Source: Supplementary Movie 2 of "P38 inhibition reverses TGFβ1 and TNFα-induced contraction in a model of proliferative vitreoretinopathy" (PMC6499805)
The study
The authors culture retinal pigment epithelial (RPE) cells from adult human donor eyes and test how they respond to two cytokines linked to proliferative vitreoretinopathy, TGFβ1 and TNFα, given singly or together. In this disease, RPE cells displaced by a retinal tear contribute to membranes on the retina.

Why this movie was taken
It is the TGFβ1-only condition in a set of time-lapses that also covers control medium, TNFα alone and both cytokines. Cells were seeded at 100,000 per well on an uncoated 24-well plate, left overnight, then given medium with 3% serum and 10 ng/ml TGFβ1. Single panel, phase contrast, no fluorescent marker. One frame every 30 min after treatment; total length is uncertain (the text says 72 h, the movie legend 96 h; the file has 150 frames). No clock is printed. Scale bar 300 µm, visible in the first frame.

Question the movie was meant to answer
How do the shape, number, movement and arrangement of adult human RPE cells change, if at all, over several days in TGFβ1 alone?

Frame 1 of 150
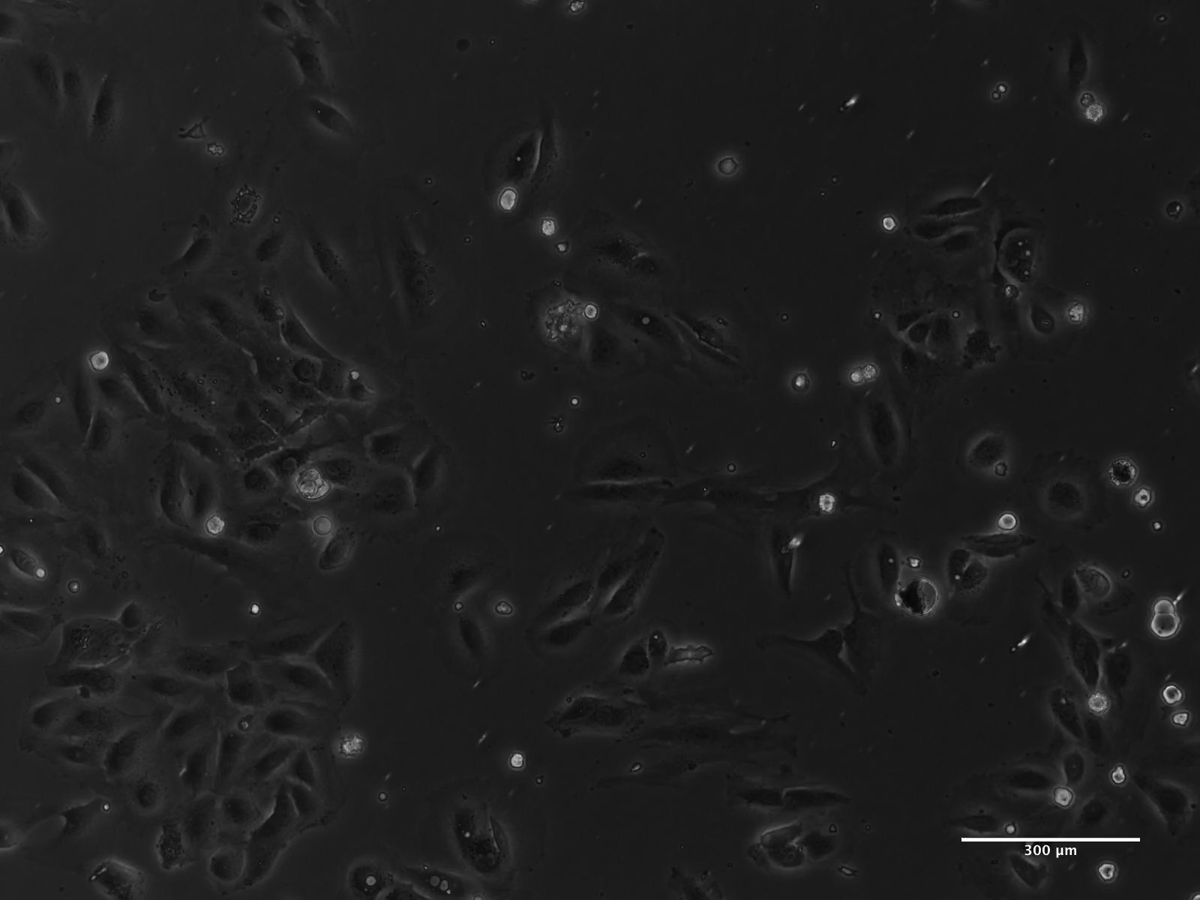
These are adult human RPE cells, which in the eye form a quiet, pigmented sheet of polygonal cells behind the retina, held together by junctions, with an apical side that supports photoreceptors and a basal side on Bruch's membrane. Displacement by a retinal tear, like plating at low density, removes neighbours and matrix and frees the cells to spread, crawl and divide. TGFβ1 acts through receptor kinases and SMADs; in other epithelia it can weaken junctions, build contractile actin and matrix, and restrain proliferation. The movie asks how much of this one cytokine alone produces.

Treatment has only just begun, so this state mostly reflects a night of attachment. The cells cover a minority of the plastic. Many have gathered in islands of closely apposed, oval to polygonal cells, while others lie alone or in small groups, some already spindle-shaped or extending long processes. Elongation here therefore cannot be credited to TGFβ1; sparse plating and free edges probably explain it. Dense granules in a few cells are probably melanin left from the donor tissue. The bright, rounded bodies are poorly attached, dying or possibly dividing cells, which a single frame cannot separate. Wide bare gaps leave room for migration and growth.

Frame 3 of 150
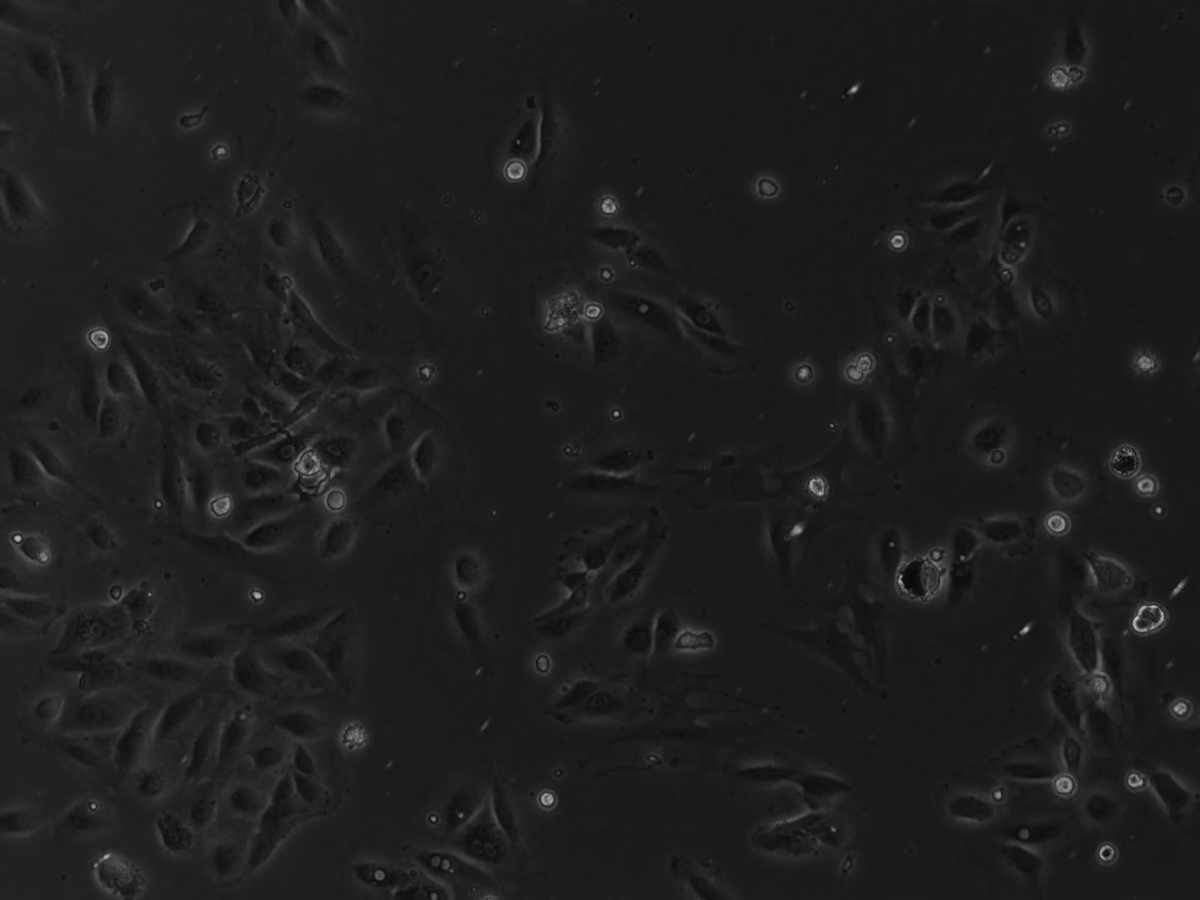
In the first hour the attached RPE cells remodel their edges and make small moves, while the islands hold together. In a cluster of spindle cells near the centre, one cell briefly contracts and looks bright, and the cluster then has ragged margins with gaps opening between its cells. This is probably local actomyosin contraction and retraction followed by respreading, though a cell rounding for another reason is possible. Nearby, a process-bearing cell loses its thin upward extension and flattens into a broad triangle, consistent with a lamella advancing over bare plastic.

Several rounded bodies shift or disappear without spreading, which favours loosely attached or dying cells for those. One rounded doublet becomes more lobed but produces no flattened daughters, so it gives no evidence of completed division.

Overall coverage is little changed. TGFβ1 can affect Rho signalling within minutes in other cells, but SMAD-driven changes usually take many hours, so ordinary motility after plating and medium change probably explains this.

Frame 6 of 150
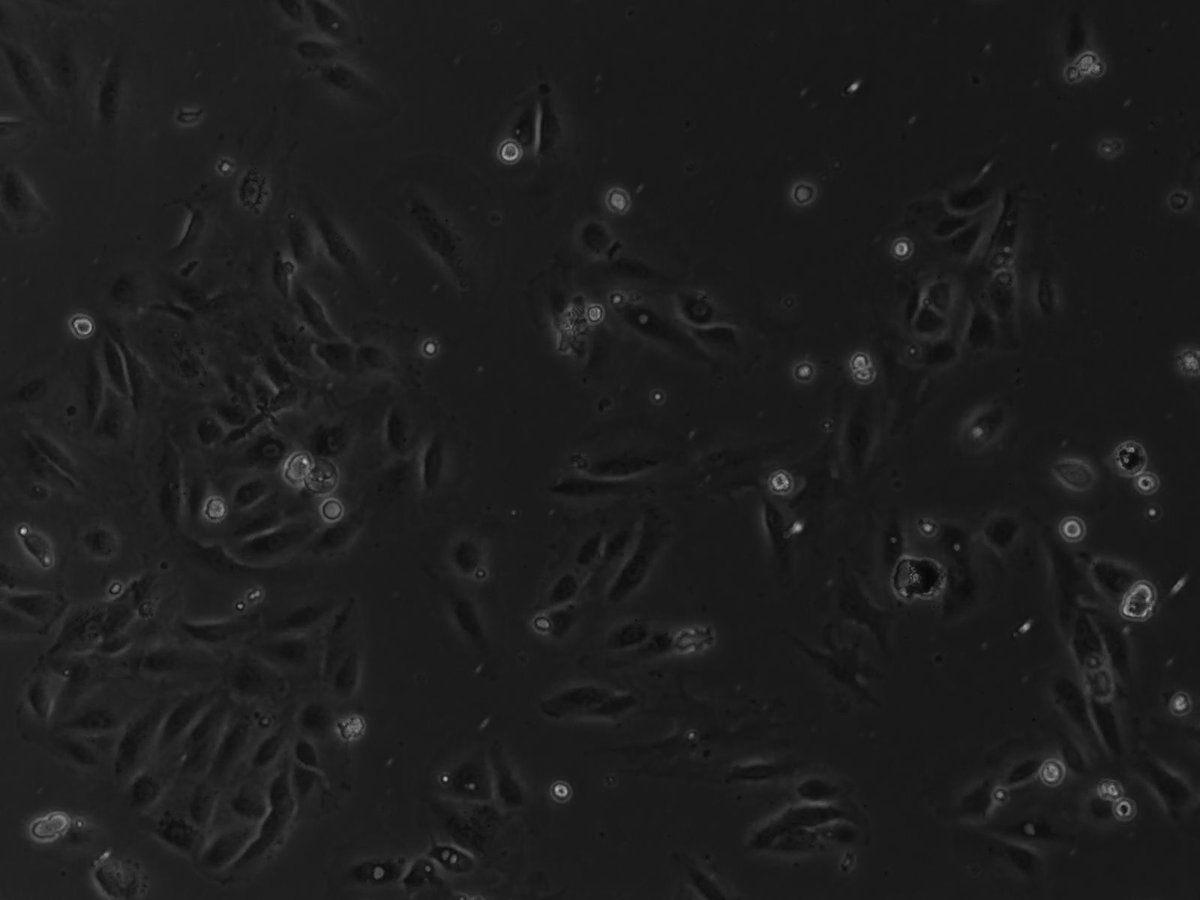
Over the next 90 minutes the RPE cells keep reshaping where they sit, and several trade broad, irregular edges for compact spindle or oval outlines. The ragged central cluster resolves into smooth, roughly parallel cells, which fits the earlier reading of temporary retraction. A widely spread cell beside the large upper island turns, and its thick central body becomes an oblique spindle while a broad, thin lamella still surrounds it, so it reorients without giving up its spread area. A flat cell near the smaller pigmented body rounds to a bright-rimmed oval and stays that way. Probably actomyosin is pulling in weakly anchored lamellae as adhesions turn over. The islands persist, so there is no wholesale scattering.

A lobed doublet shifts against an attached cell and another turns without separating, suggesting poor attachment. Near the lower island, a rounded body appears and then becomes two-lobed; cytokinesis is possible, but a drifting or dying cell would look similar, and no daughters have spread.

Coverage barely changes. At under three hours, little of this can be assigned to TGFβ1.

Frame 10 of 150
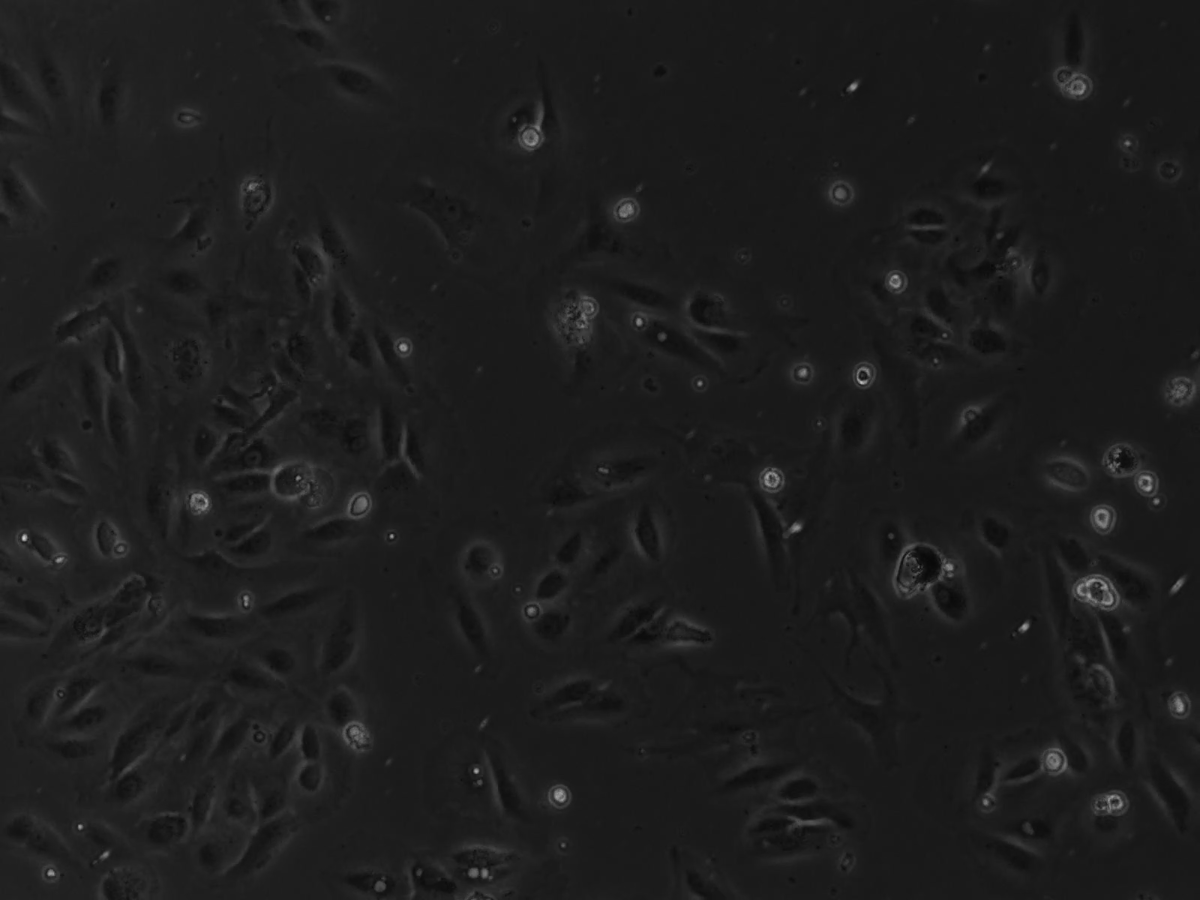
The RPE cells continue to swap shapes and neighbours over these two hours, and the swaps run in both directions. The widely spread cell beside the upper island flattens further, its central body thinning into a broad, ragged-edged sheet, so its spindle-like look was only a phase of repolarising. The central cluster of parallel cells loosens: one spindle drifts aside while the others shorten into a chain of ovals. The upper group on the opposite side from the islands likewise trades long, bundled cells for shorter, looser ones; two existing cells there come to lie side by side, so the pair is not evidence of division. Probably this reflects adhesion turnover and actomyosin tension.

At the outer edge of the upper island, a smooth, rounded body roughens and stretches into an attached, elongated cell within about an hour, and a blebbed body touching the central cells becomes angular, so some bright bodies are viable cells attaching late. The two-lobed body near the lower island disappears, and flat cells now lie nearby, which could be respread daughters, though they cannot be traced.

Both islands persist with little net growth. This still looks like general motility, with no clear TGFβ1 signature.

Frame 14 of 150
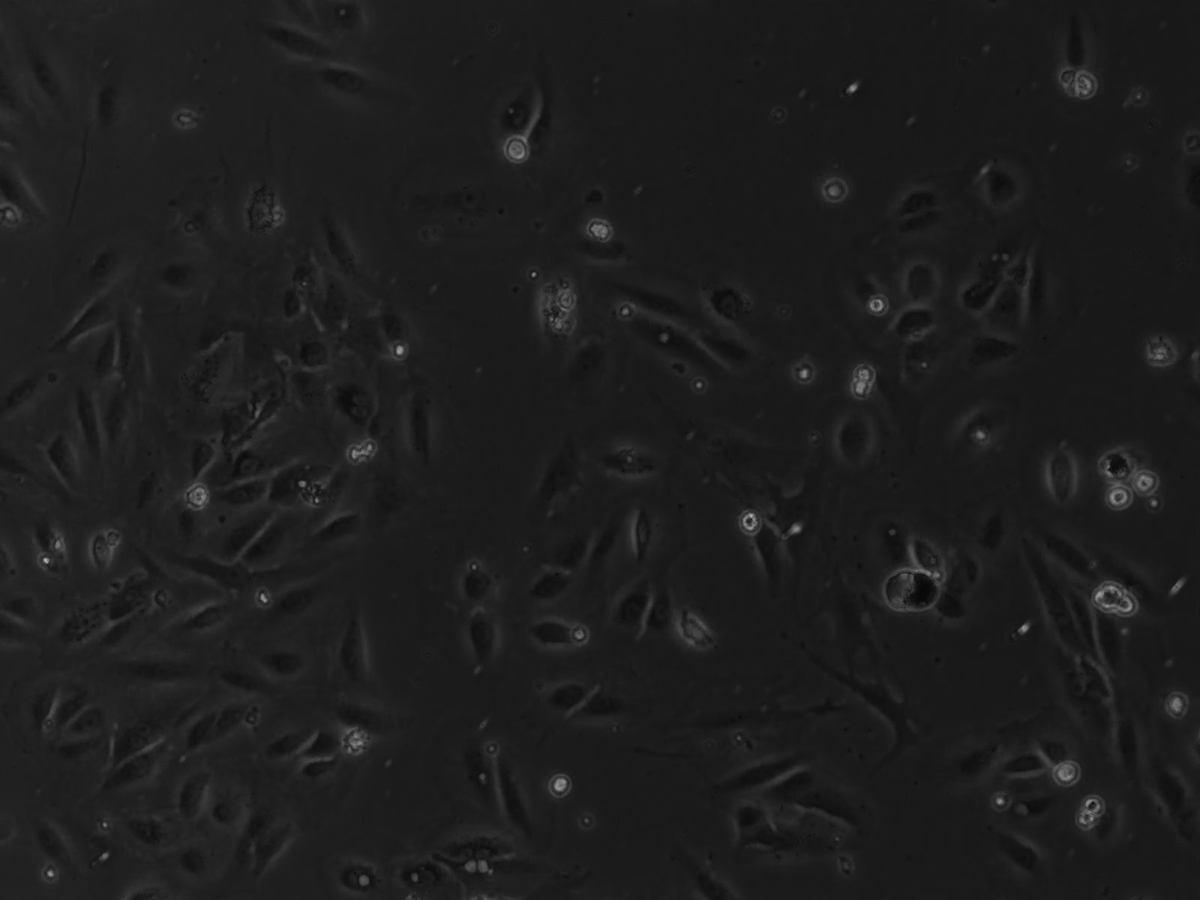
The RPE cells are still mainly polarising and re-anchoring, and some now pull into longer, narrower forms. Right of centre, a process-bearing cell draws its concave edge into a long, straight process, as expected when actomyosin pulls against a few remaining adhesions. Beside it, broad overlapping cells resolve into slender, roughly parallel spindles. Yet the upper group on that side goes the other way, with several cells becoming short ovals, so there is no population-wide elongation. The bright-rimmed oval near the pigmented bodies becomes rounder, then lengthens along a new axis, showing that it is viable and can repolarise.

In the upper island, a large rounded cell abruptly gives way to a flatter, granular area, probably by respreading, though collapse is possible. A rounded body below the upper group again shows two lobes, which it had already shown in the first hours, and it stays unspread; this is probably the same loosely attached pair turning to face us, not a division.

Both islands persist without clear growth. At about 6.5 hours, early SMAD-driven transcription could be under way, but these mixed shape changes do not demonstrate a TGFβ1 effect.

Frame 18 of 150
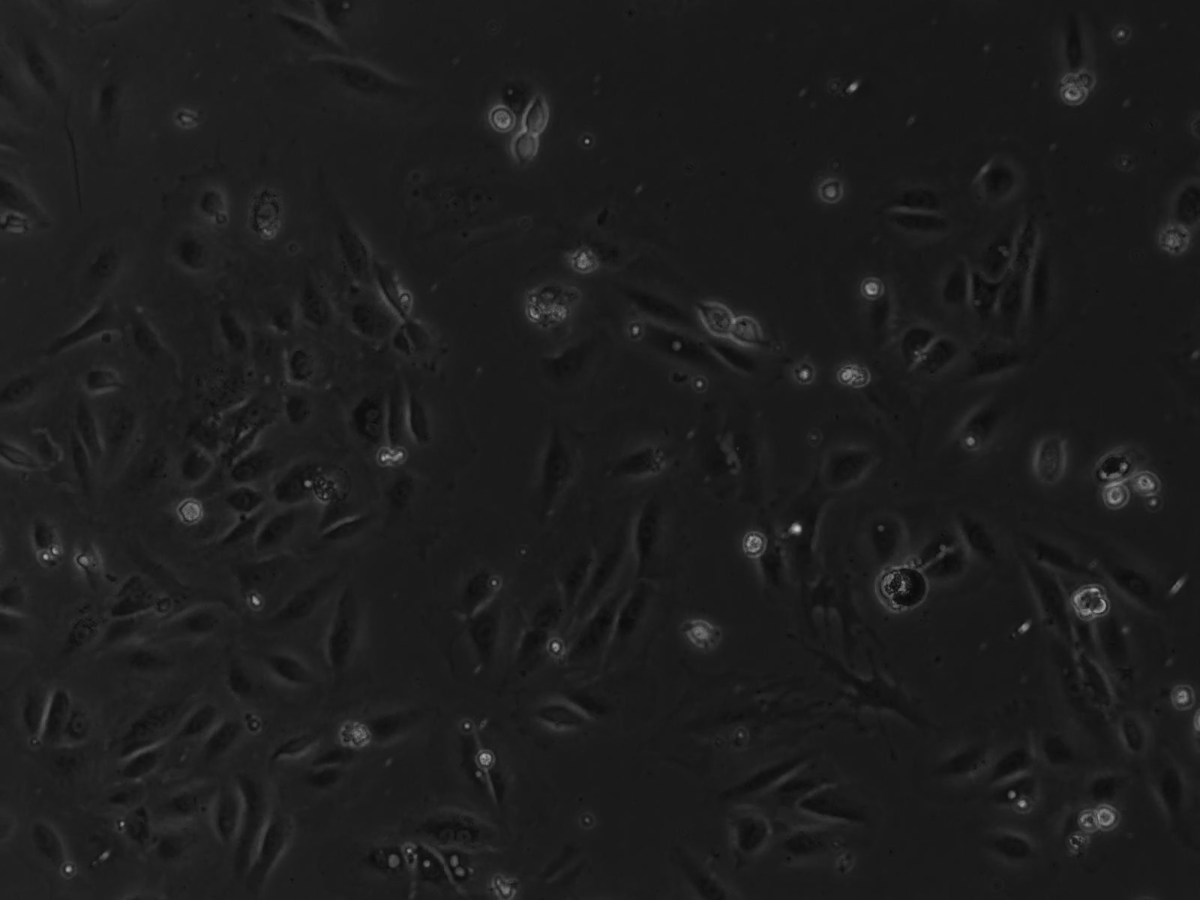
Some RPE cells now divide, giving the clearest evidence so far that the culture is proliferating. Below and right of the upper-middle spindle cluster, two rounded bodies appear where a broad, flat cell had been, then give way to a flattened pair, as expected when daughters respread after mitosis. In that cluster, an attached cell swells into a bright-rimmed oval and within 30 minutes becomes two touching lobes. A cell in the isolated group above does the same, and one at the upper island's edge probably does too. Unlike the earlier doublets, these arise from attached cells, making cytokinesis much likelier than drift.

TGFβ1 has therefore not stopped division by about 8.5 hours; these cells were probably already committed to the cycle when treated.

Motility continues: the short ovals below centre become long, nearly parallel spindles, while the process-bearing cell to their right shortens its process and grows several ragged projections. Across the field, distinctly elongated cells rise from about a third to about half of the attached bodies. Cells in the control-medium movie stay near a third over the same hours, so this may be an early TGFβ1 effect, although one field per condition and single-cell reversals limit the claim.

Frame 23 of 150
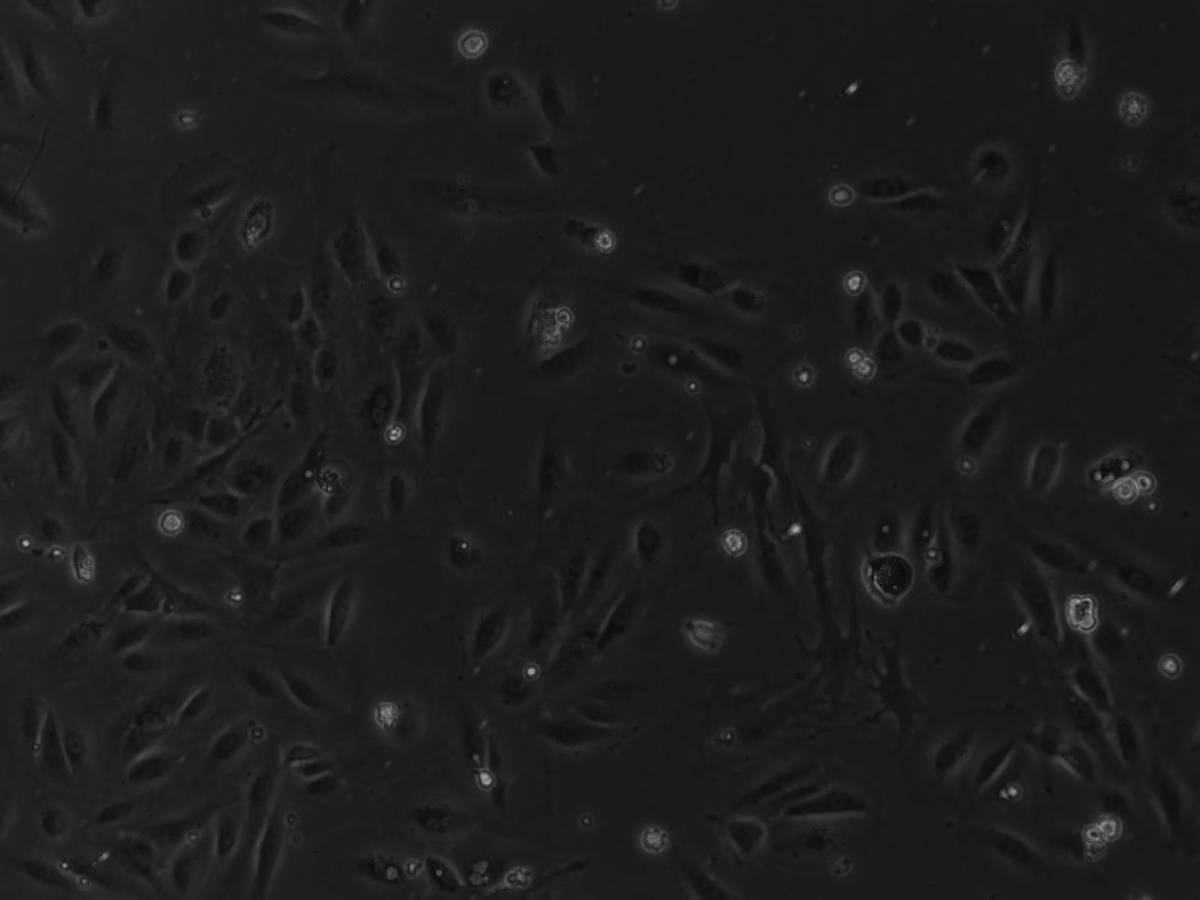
The RPE cells complete the divisions that had just begun, and the daughters re-enter the adherent, motile population. In the spindle cluster, the two-lobed cell flattens within about 30 minutes into two small cells that stay side by side. In the isolated group above, the lobes also flatten but crawl apart, so the cytokinesis reading holds for both. At the upper margin of the upper island a further cell thickens while keeping tapered ends, and within an hour two small ovals lie end to end in its place, so division continues there too.

In the upper group opposite the islands, two close cells become angular, and one then turns bright and thick, trailing processes. A loose chain of small, compact cells follows. Division plus respreading probably contributes, though contraction and rearrangement of neighbours could look similar.

The broad, ragged cells right of centre draw out into long, narrow strands, while a neighbour becomes star-shaped. This suggests strong contractility with anchored processes, but it is local: most island cells remain oval or short spindles, and both islands persist. At about 11 hours, SMAD-dependent remodelling is plausible, and the modest overall shift toward elongated cells is holding, though ordinary motility accounts for most single-cell changes.

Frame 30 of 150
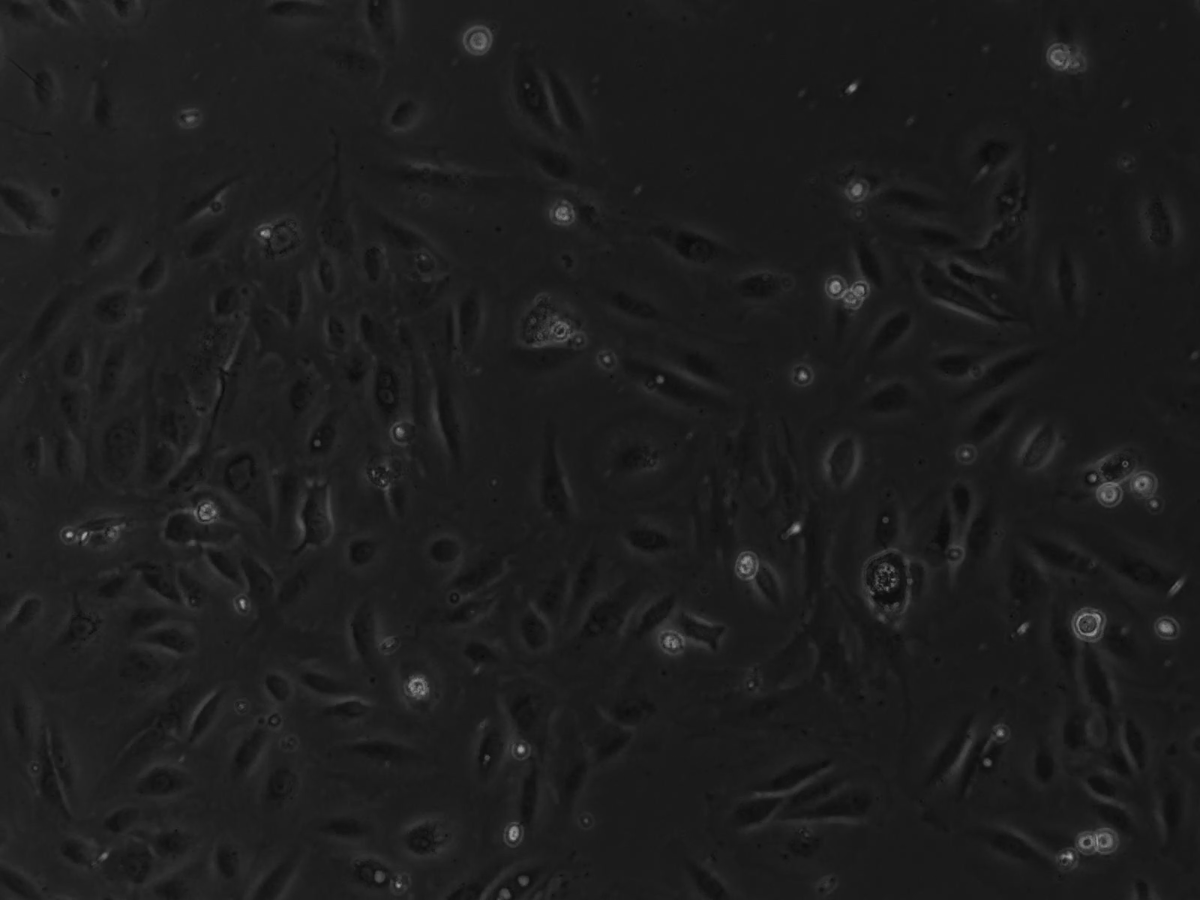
The RPE cells pass through a cluster of divisions around 12 to 13 hours. At the top edge of the upper island, a cell rounds into a bright ball, becomes two lobes 30 minutes later and is flat after another 30, the tempo of ordinary mitosis. Left of centre, an attached cell thickens while keeping tapered corners, pinches into a dumbbell and leaves two small, flat cells, so it completes cytokinesis without ever becoming a full sphere. Division is therefore under way well after treatment.

In the upper group opposite the islands, the chain of small, compact cells lengthens and separates into spindles and ovals, as expected if the cells regain adhesion and migrate. Right of centre, the narrow strands and star-shaped cell lose their sharp processes and become broad and thin. Probably protrusion and new adhesion now outweigh contraction, which argues against a fixed mesenchymal state in those cells.

The large, rounded pigmented cell, attached but never spread until now, begins to flatten and shows bright vesicles inside, so it too is viable. The crumpled body near the strands becomes angular with short processes; a rounded body that drifts against it remains unspread. At about 14.5 hours, proliferation continues and single-cell shape remains plastic.

